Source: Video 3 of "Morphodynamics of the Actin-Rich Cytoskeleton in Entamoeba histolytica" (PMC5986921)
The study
The authors examine the expression, structure and dynamics of actin in Entamoeba histolytica, a highly motile parasitic amoeba with a single actin protein and no microtubules outside the nucleus. They combine transcript data, protein modelling, fixed-cell staining, proteomics of actin-binding proteins and live imaging.

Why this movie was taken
It is the live-imaging part of the basic description of actin. A trophozoite transfected with amoebic actin fused at its C-terminus to HaloTag was labelled with the fluorescent TMR ligand and filmed in serum-free medium at 37°C; the caption mentions no drug treatment. Single greyscale panel, one selected confocal plane, spinning disk, 63x objective. Brighter means more actin-HaloTag; the tag alone does not separate monomeric from filamentous actin. Structures outside the plane are not seen. 582 frames according to the caption, played at 15 per second; the real interval between frames is not stated, and many frames in the file are duplicates. The caption gives a 10 µm scale bar, but none is evident in the first and last frames.

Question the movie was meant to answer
Where does actin concentrate in a living trophozoite, and how do these accumulations change over time?

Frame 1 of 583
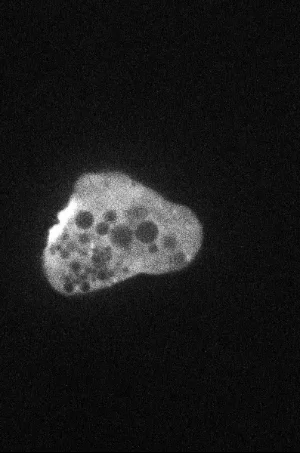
This trophozoite is a crawling, feeding amoeba that must shape itself almost entirely with actin, since it has one actin protein and no microtubules outside the nucleus. In *E. histolytica*, myosin II contraction of the cortex is known to raise internal pressure, so cytoplasm pushes out blunt, bleb-like pseudopods where the cortex yields. Actin then rebuilds the cortex there, and cortex and membrane are gathered into a rear uroid. Actin also assembles into cups that engulf prey or fluid. The actin-HaloTag signal will show where actin concentrates and how long each accumulation lasts.

At this moment the cell keeps much of its actin dispersed through the cytoplasm, which is evenly labelled and probably includes a large reserve of unpolymerised subunits. Vacuoles exclude actin and appear as dark discs, crowded in one half of the cell; one of the paler discs could be the nucleus. Two broad, smooth lobes hold few vacuoles, as expected of pseudopods. Most of the margin has no distinctly brighter cortex, but one flank carries a dense, ragged actin patch with a notched outline. That patch is probably filamentous and could be a contracting, folded uroid, an endocytic cup or an adhesion; a single frame shows neither its fate nor the direction of travel.

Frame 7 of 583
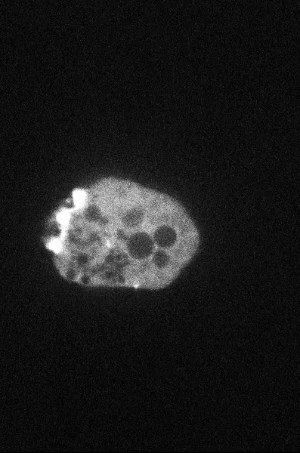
The trophozoite reshapes its actin-rich flank while pushing cytoplasm away from it. The dense actin plaque first lengthens along the margin, then gathers into three thick clumps whose intervals sink inward. Thin, weakly labelled sheets still span the pockets between the clumps, about halfway in brightness between medium and cytoplasm. They could be the rising walls of endocytic cups, or slack membrane folded over a cortex contracting in a uroid; myosin II would probably drive the second, but it is not labelled.

The large vacuoles drift away from the clumps, so the endoplasm is flowing toward the opposite end. That end does not advance: its tip stays put while the concavities beside it fill and the two lobes merge into one rounded body. The cell is therefore redistributing its volume rather than crawling far. Near this end, tiny actin spots appear at successive sites along the margin. A new one lights up while the previous one is still visible, so these are probably brief local assemblies and not one spot carried rearward.

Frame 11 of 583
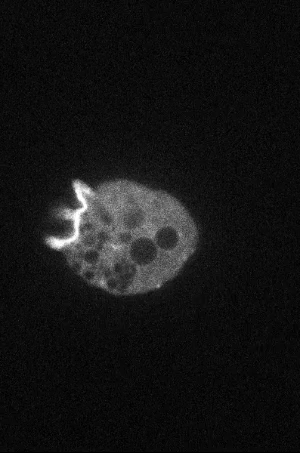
The trophozoite remodels its thick actin clumps into a thin, continuous scalloped band whose floor sinks toward the cell body. One end projects farther out while the opposite tip stays nearly fixed, leaving actin-lined hollows between arms. The weakly labelled sheets have gone and the hollows are now open and nearly as dark as the medium, which favours the cup reading: actin may be building ruffles or cups to capture fluid or particles. A contracting uroid with tips stuck to the substrate would look similar, and no closure or captured vesicle is visible. The middle ridge fades, so its actin is disassembling or leaving the plane.

The rest of the cell rounds up without advancing, as expected if cytoplasm pressure pushes out its flattened side. The tiny cortical actin spots stay put and appear or fade at different sites, again fitting brief local assembly, perhaps at endocytic or adhesion sites. A short actin bar near the cell centre also fades.

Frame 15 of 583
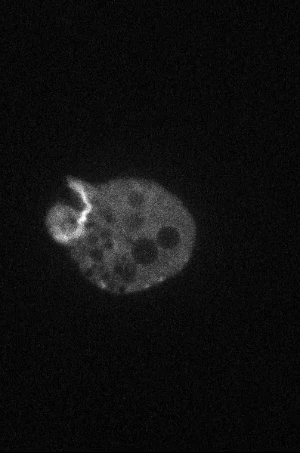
The trophozoite rounds off one of its two actin-lined hollows while the other stays open. The lower arm thickens and curls, and a faint sheet arches from the middle ridge to meet it. By the end they form a ball with an actin-rich rim and a small dark centre, still joined to the bright band. This strengthens the cup reading: actin-driven lips probably closed around fluid or a particle, with the cup wall now crossing the focal plane. A lobe filling with cytoplasm would also look round and labelled, and no vesicle has visibly moved inward, so uptake is unproven. The middle ridge probably left the plane earlier rather than disassembling.

The curled arm keeps close to three times the cytoplasmic actin signal as the ball forms, so it is bent into place without a visible loss of actin. It looks dimmer only because the signal of the whole cell falls together in these frames. The body and large vacuoles barely move, so this remodelling is local and not locomotion. Several cortical spots now line the opposite flank, and the central bar briefly returns, then fades.

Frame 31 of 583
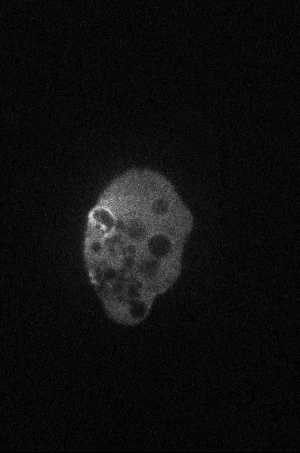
The trophozoite has probably finished a cup and drawn it into the body, giving the strongest support so far for uptake over a uroid. Its actin-rich lip first spreads over the remaining hollow as one rounded, strongly labelled lobe, with the old bright band at its base. This lobe then withdraws, and a dark compartment with a thin actin rim appears where the band was. The ball's earlier dark centre did not persist, so it was probably an advancing lip rather than an already closed cup. The compartment stays at the margin, and an opening outside the plane remains possible. Its bright inner piece could be a wall fold or labelled cargo.

Meanwhile the body lengthens. A vacuole moves into a new blunt end, while the opposite broad lobe stays nearly vacuole-free. Neither end shows a strong actin cap, consistent with pressure-driven shaping. A cortical actin spot brightens, spreads and fades; another appears later on the same flank, again fitting brief assembly.

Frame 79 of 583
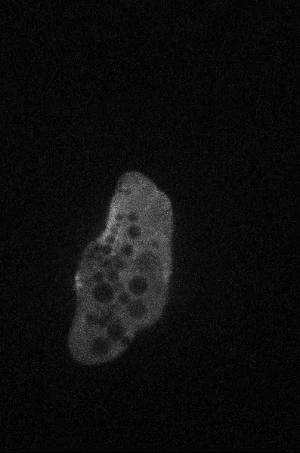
The trophozoite strips the actin coat from its presumed new endosome and then constricts at the same flank. The compartment first shrinks and rounds within a nearly complete actin rim, supporting cup closure. The rim then gives way to a diffuse actin patch among several small vacuoles, so the compartment has probably lost its filament coat and shrunk or divided, although it could have left the plane.

The patch becomes an actin-enriched band along a deepening concavity, and a waist forms between two lobes. Myosin II may be contracting this cortex, but leftover cup actin in a passively bending flank would look similar. Vacuoles enter the formerly vacuole-free lobe, which later narrows without advancing.

Late in the interval, the vacuole-rich end quickly pushes out a smooth, blunt lobe and vacuoles move into it. It shows no actin cap, fitting pressure-driven extrusion, while fresh cortical actin spots appear on the flank behind it. The waist band persists but weakens.

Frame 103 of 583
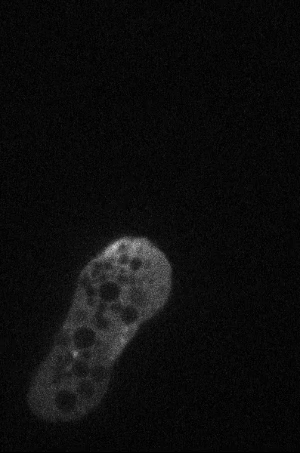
The trophozoite is now truly crawling: the vacuole-rich lobe has become the front, and the formerly vacuole-poor lobe has become a retracting rear. The rear shortens steadily and rounds up while the front advances in steps and then broadens, with vacuoles following into it. The front remains weakly labelled without an actin cap, supporting pressure-driven extrusion over an actin-packed leading edge.

The waist band stays nearly in place as the rear tip draws in toward it, so the band ends up as a diffuse actin-rich shoulder on the rear. Myosin II contraction there probably helps push cytoplasm forward. The old cup flank is therefore becoming part of a uroid-like rear, although the earlier uptake reading can still stand.

On the other flank, behind the new pseudopod, an actin spot grows into a patch along the concavity and holds its position while the cell moves past, then spreads forward. It may mark an adhesion or a cortex restraining the neck. A compact actin spot also appears among the front vacuoles, possibly on an endosome.

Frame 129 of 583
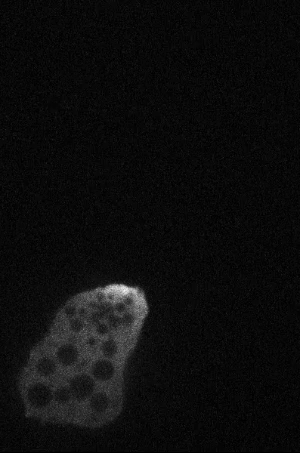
The trophozoite now forms a uroid-like rear, and contraction there probably drives that end forward. The diffuse actin shoulder spreads across the rear tip and concentrates into a dense cap as that end narrows and moves steadily toward the front. Its margin becomes ragged, with a small knob beside the cap, as expected when membrane folds over a shrinking cortex. Cortical compaction with myosin II would explain both changes, although new actin assembly could also enrich the cap.

The front gains little ground but widens, so the cell shortens and the neck fills out. Large vacuoles crowd the front while small ones stay packed under the cap, so endoplasm is flowing forward faster than the front can advance. One large rear vacuole disappears late, having left the plane or divided. The front still lacks an actin cap, with only small spots and corners along its flattened edge, perhaps adhesion points.

The neck patch fades early, which argues against a lasting adhesion or restraining cortex. The compact spot among the front vacuoles also disappears.

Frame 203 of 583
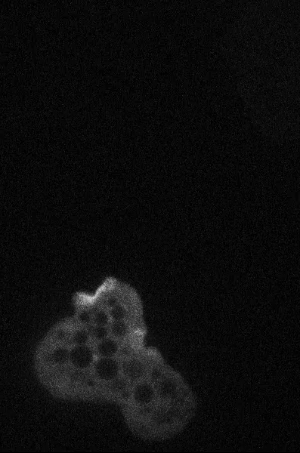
The trophozoite loses its front-rear axis and turns, probably because internal pressure now escapes through other weak sites in the cortex. A smooth lobe first swells from the rear corner beside the actin cap and pushes backward. The cap actin remains as a band at the lobe's base and then fades while the lobe fills evenly. This fits a bleb leaving its old cortex behind, although an actin-driven protrusion is not excluded.

The old front rounds up and draws back slightly. A small bulge then breaks out on the flank near it, broadens, and quickly becomes a long, blunt pseudopod without an actin cap. Vacuoles flow into it, probably making it the new front. A compact actin spot among the central vacuoles lasts through much of this change, unlike the short-lived cortical spots; it may sit on an endosome.

Meanwhile, actin reassembles along one side of the rear lobe, where two lips now flank an actin-lined hollow. This could be another cup or retracting folds; it has not closed. Fresh, ragged actin also collects at the concavity behind the new pseudopod, either starting another cup or restraining the neck.

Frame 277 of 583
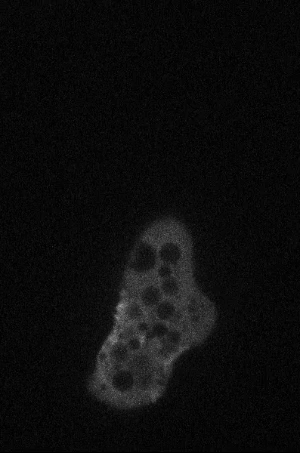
The trophozoite now completes its clearest uptake. Actin builds a thick, open cup at the concavity behind the last pseudopod. A smooth, capless bulge rises over the mouth, and the lumen vanishes from this plane, leaving a dense actin mass. A closed ring around a dark compartment then appears at the same site, surrounded by cytoplasm. The lumen was probably squeezed during closure and then relaxed, although a shift through the plane would look similar. The compartment is probably a macropinosome, since its lumen is nearly as dark as the medium, but an unlabelled particle could be inside. It stays nearly in place and widens by about a quarter while its coat fades from twice the cytoplasmic level almost to background, so uncoating does not collapse it. It then becomes angular and elongates, and by the end is no longer identifiable among small vacuoles and actin spots.

The other actin-lined hollow collapses into a cap without a visible vesicle. A smooth lobe without a cap then extends beside that end, and vacuoles stream into it, while the recent pseudopod is absorbed into the rear. Polarity has reversed again. Actin persists along the flank concavity behind this front, probably as contracting cortex, and a blunt side lobe emerges opposite.

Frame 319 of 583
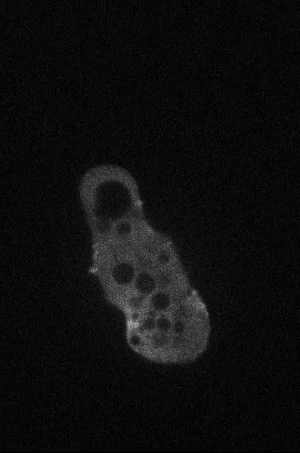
The trophozoite keeps its new polarity but advances by pausing and then breaking out at a fresh site, as expected when contraction at the rear pressurises the cytoplasm. A small pointed lobe starts at one front corner but soon draws back, and the front flattens. Meanwhile the rear tip shortens and its actin gathers into a dense band along one flank, supporting the earlier contracting-cortex reading. Small actin spots briefly dot the flattened front, perhaps marking cortex that resists pressure.

A small, evenly labelled lobe then emerges abruptly from the other front corner. It lacks an actin cap and vacuoles at first; it then widens, and the largest vacuole moves in until only a shell of cytoplasm surrounds it. This order suggests that pressure opens the pseudopod and flow then carries the vacuole forward.

The former side lobe stays nearly in place and becomes part of the rounded rear. A small dark compartment appears beside the rear actin band and persists, perhaps newly internalised, but I see no cup closing. Actin spots on both flanks may mark brief endocytic or adhesion sites.

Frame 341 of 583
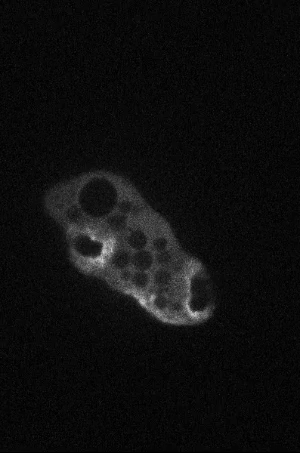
The trophozoite builds two large uptake cups almost at once, on opposite flanks, while its rear contracts. Behind the front, the scattered cortical spots give way to an actin patch. The patch sinks into a notch and deepens into a cup, whose lips meet around a dark lumen in this plane. This suggests that some spots I called brief endocytic or adhesion sites are early cup sites. Actin is densest at the cup's inner base, probably through new branched-filament assembly, although contraction could also compact it.

At the rear corner, an actin-rich lip extends beside a hollowing margin until a faint outer wall spans it. Both lumens are as dark as the medium, so macropinocytosis is likely, but sealing and unlabelled cargo remain unresolved.

Meanwhile the rear tip draws in and actin spreads along its margin, consistent with cortical contraction. The front swells sideways without a cap, and small vacuoles move into it. The small compartment beside the rear band deforms and is lost, so its fate is unclear.

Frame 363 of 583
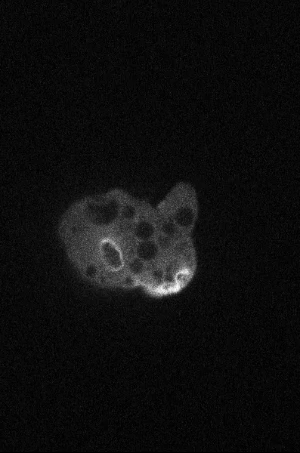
The trophozoite probably completes uptake at the front cup, while the rear cup largely collapses. Around the front lumen, actin thickens inward as the lumen shrinks to almost nothing in this plane. The broad, ragged coat then fades to a thin arc and finally a sharp ring around an oval compartment, well inside the cytoplasm. Closure followed by disassembly of the outer filaments would explain this, although the ring's reappearance may partly reflect the compartment shifting through the plane.

At the rear, the outer wall thickens and the lumen narrows to a slit, leaving a folded actin sheet and a small ringed pocket at one end. Most fluid was probably squeezed out or passed out of plane.

Contraction there may raise pressure: the rear shortens, its actin condenses into a cap, and a smooth, capless lobe bursts from the opposite flank. It elongates and a vacuole moves in, while the old front rounds up, so the cell is turning again.

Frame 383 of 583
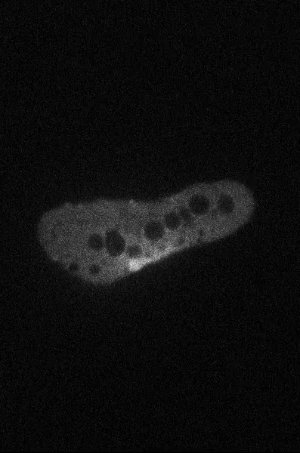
The trophozoite strips the actin coat from its new endosome while the compartment itself stays in view, a clean sign that uncoating is a separate step after uptake. The ring thins gradually and is gone by the end, yet the dark oval does not shrink; its section even widens, by roughly a quarter. Filament disassembly explains this better than focal drift or collapse, and a stiff coat giving way could let the oval relax; the lumen's contents remain unknown.

The cell also commits to its new pseudopod. The lobe pauses and broadens, the flank beside it swells, and then it lengthens quickly without an actin cap as large vacuoles file in. The opposite end extends a little too, so the cell is elongating as well as turning.

The former rear cap flattens, absorbing the small ringed pocket without a visible vesicle, and ends up as a mid-flank band. It fades most beside the new pseudopod, leaving a dense patch farther back. Its cortex is probably being stretched and disassembled there, or drawn rearward by contraction, so calling this region the rear no longer fits.

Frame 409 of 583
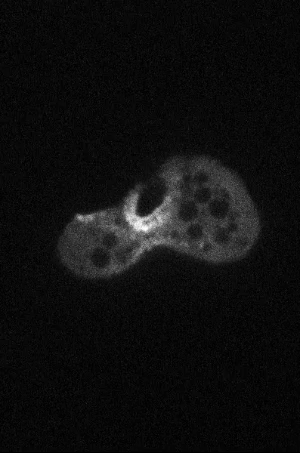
The trophozoite builds another large uptake cup in the concavity behind its swelling front, where earlier cups also arose, so this neck region may favour cup assembly. A faint actin patch grows into a ruffled margin, then quickly becomes a deep cup. Its rearward lip extends into the medium, which favours new filament assembly over simple cortical compaction. Actin is densest at the base and rearward wall, while the front-side wall is weaker and probably gains height partly from the expanding pseudopod. The mouth narrows but is not clearly sealed; the dark lumen could hold fluid or unlabelled cargo.

Across the neck, the old actin band thins and weakens as the cup strengthens. Filaments may be turning over into a shared actin pool, but this is not shown. The rear rounds and draws in while the front widens without a cap and gathers vacuoles, fitting pressure-driven flow. A small actin projection on the rear lobe persists, perhaps a membrane fold or retraction site. The uncoated endosome becomes irregular and can no longer be followed confidently.

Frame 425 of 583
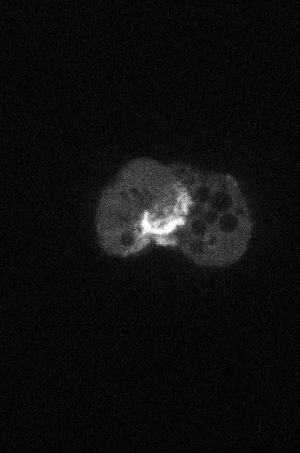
The trophozoite seals the cup across this plane and then compresses it until no lumen is visible here. A faint outer wall first bridges the mouth. The rearward wall then swells inward, reducing the lumen to a crescent, a slit and finally nothing. The dense actin base remains as an arc inside the cell. Earlier cups also lost their lumen in this plane shortly before a ringed compartment appeared, so uptake may be under way despite the missing lumen; failure or a move out of focus is still possible. Pressure-driven inflation of the weaker wall would explain the compression.

The rear's small actin projection proves to be an active site: it grows into ruffled folds, then its actin ends up inside a smooth, even swelling and fades. This resembles a bleb leaving old cortex behind to disassemble. The two swellings merge into one capless, nearly vacuole-free lobe.

Meanwhile the cell shortens, mainly as the rear draws in, while actin gathers across the neck. Contraction there may supply the pressure. The front flattens and retreats slightly, so forward crawling has stopped.

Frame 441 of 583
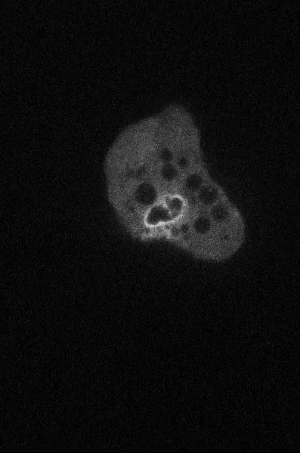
The trophozoite probably completes uptake: the dense arc thins to a sharp line and then reappears as a ring around a dark compartment inside the cytoplasm. Loss of the outer filaments would leave such a thin coat. The lumen opens from a small wedge into two connected pockets with an actin-lined ingrowth between them, so the sealed cup was probably squeezed or folded and then relaxed. Rotation of a folded compartment through the plane would look similar, and the ingrowth could instead be two endosomes joining.

Opposite the contracted neck, a smooth capless lobe bursts out, lengthens quickly and stalls. A vacuole reaches its tip, then leaves view, and smaller ones follow at the base. The vacuole-poor lobe then swells alongside, making a broad new front. The former front narrows and its brief cortical spots fade, so the cell has turned again. Weaker, diffuse actin remains along the neck concavity, perhaps still contracting.

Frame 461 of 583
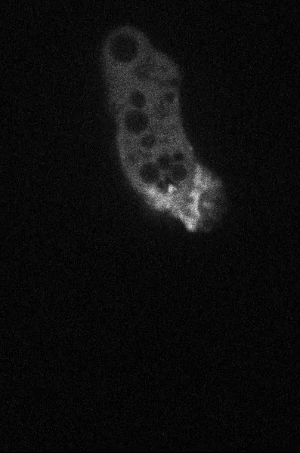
The trophozoite is now polarised and crawling, and its former front has become an actin-rich rear. Actin first appears there as spots along the margin, then spreads into a cortical cap that condenses as the rear shortens and draws inward. Late on, this cap joins the weaker neck actin. Myosin II contraction probably compacts this cortex and pressurises the cytoplasm, though new assembly must also contribute, since the spots arose before most of the shortening. A dim, mottled swelling then rises outside the dense band. It resembles the faint outer wall that spanned the earlier rear cup, so another cup may be forming here; membrane bulging off its old cortex could look similar.

The opposite lobe lengthens rapidly without an actin cap. Vacuoles follow, and a very large one reaches its tip late, leaving only a thin shell of cytoplasm.

The two-pocket endosome loses its actin ring gradually, while its internal partition stays visible longer. It then becomes small dark pockets around a bright actin spot. This favours division over the earlier alternative of two endosomes joining, although rotation through the plane remains possible.

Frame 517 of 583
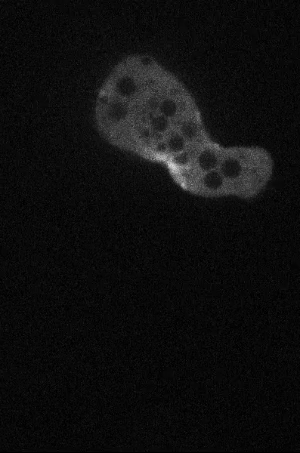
The trophozoite turns its actin-rich rear into an uptake site and then into a new pseudopod. The mottled swelling thickens into actin-rich walls around a long, curved lumen nearly as dark as the medium, which makes it a cup wall. The lumen then disappears first at its neck end and narrows to a small hole at the other. Soon afterwards a compact actin ring around a dark compartment appears at the neck. One part of the lumen was probably pinched off as an endosome there, while the rest was squeezed out or left the plane. A second actin patch in the lobe disperses without leaving a visible vesicle.

As the cup actin disperses, the lobe fills evenly, takes in vacuoles and extends quickly without an actin cap, then stalls. The old front draws back and its brief cortical spots mostly fade, so polarity has reversed.

The endosome loses its ring gradually, then appears smaller and misshapen, perhaps through shrinkage or focal drift. Actin remains along the neck concavity, probably as contracting cortex.

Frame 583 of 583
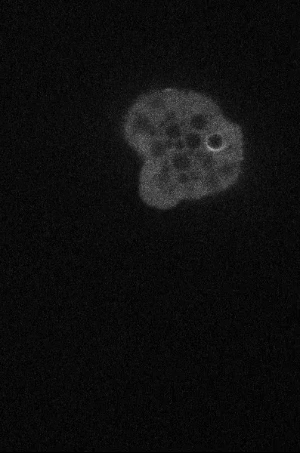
The trophozoite carries out one more uptake, repeating the earlier sequence from spots to ringed endosome. Cortical spots opposite the old neck band gather into a ragged patch, which quickly becomes a deep, actin-dense cup with an extended lip. A smooth, capless swelling then rises over the mouth, and the lumen vanishes from this plane, leaving a dense actin mass that shrinks inward. A ring then opens at that site around a dark lumen. Its section doubles while the coat thins, as expected if a squeezed compartment relaxes and sheds its filaments; focal shift could contribute, and cargo remains unresolved.

As the cup forms, the neck band spreads beneath an outward-filling margin, then disappears, leaving only a brief internal actin spot. This fits cortex being left behind and dismantled, perhaps freeing actin for the cup, though that transfer is not shown.

After a brief extension, the front withdraws and the rear draws in, so the cell rounds up and loses polarity. A smooth, capless lobe finally bulges beside the former neck, probably where pressure found weak cortex.

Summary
This trophozoite keeps much of its actin dispersed in the cytoplasm and repeatedly concentrates it into cortical spots, endocytic cups and contracting bands. Real times are unknown, so frame numbers serve as times. An early actin-rich flank remodels into cups and probably yields an endosome (frames 1–79). The cell then crawls: blunt lobes without an actin cap push out, vacuoles flow in, and actin gathers at the shortening rear (79–129). It later reverses or turns repeatedly (129–277, 341–383, 425–441, 461–517). Pressure from myosin II contraction, known from other work, probably drives these lobes; neither pressure nor myosin was measured. Large cups form around frames 203–277, 319–363, 383–441, 461–517 and 517–583. Each of these intervals yields an actin-ringed compartment, although the rear cup of 341–363 does not. Ringed compartments that can be followed lose their coats, most clearly at 226–256 and 363–383. By 583 the cell has rounded, with a ringed compartment inside. Some actin-rich rear structures become cup walls or the base of new pseudopods, so an actin-rich end is not always a uroid.

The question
The movie answers the question partly: clearly for location and sequence in this plane, but not for rates or filament state. Actin concentrates in cups (409), around recently internalised compartments (233, 363, 583), in rear caps and concave flanks (129, 319), and in small cortical spots (79, 319). Advancing lobes are nearly uniform, without a strong cap (79, 319). Spots come and go, and some grow into cups; cup actin thins to a ring and then disappears (363–383). Rear caps build during retraction and fade when the cell turns (129–203). The whole-cell signal halves between frames 7 and 14, is steady just before and after, and later partly recovers. This is not the steady decay expected of bleaching and is probably an illumination or display change. The brightest early actin is also saturated, so absolute amounts cannot be compared; ratios to the cytoplasm can. One cell and one plane leave cup closure and generality uncertain.

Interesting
First, large cups recur at concavities behind swelling lobes (209, 341, 409), and smooth bulges rise over or beside them as they close (216–228, 424–430, 562). In *Dictyostelium*, blebs also favour concave regions, where membrane tension helps detach membrane from cortex (PMC5532237). A concavity might therefore favour both assembly and detachment. The recurrence is clear, the cause speculative. Imaging volumes with membrane-tension and phosphoinositide probes, then imposing curvature in shaped microchannels, would test this.

Second, these cups lose most or all of their lumen in this plane before a ring opens (216–226, 342–362, 414–436, 476–486, 562–572). Repetition suggests squeezing during closure and later relaxation, though a regular inward shift through the plane is possible. *Dictyostelium* cups are thought to close by actin polymerisation without contraction (PMC7616836). Three of the rings widen by a quarter or more as they fade (226–256, 363–383, 572–583), so the coat may hold the endosome compressed. Fluid dextran, a membrane marker and fast volumes would show sealing and volume; acute actin stabilisation should delay both uncoating and widening.

Third, actin-rich regions become capless pseudopods after their actin disperses (129–203, 461–517). Cortical disassembly may choose the next front, linking uptake to turning. The order is visible; causation is a guess. Local photoactivated cortical weakening, with myosin II and membrane reporters, should trigger lobes there; comparing turning rates when macropinocytosis is inhibited would test the link.

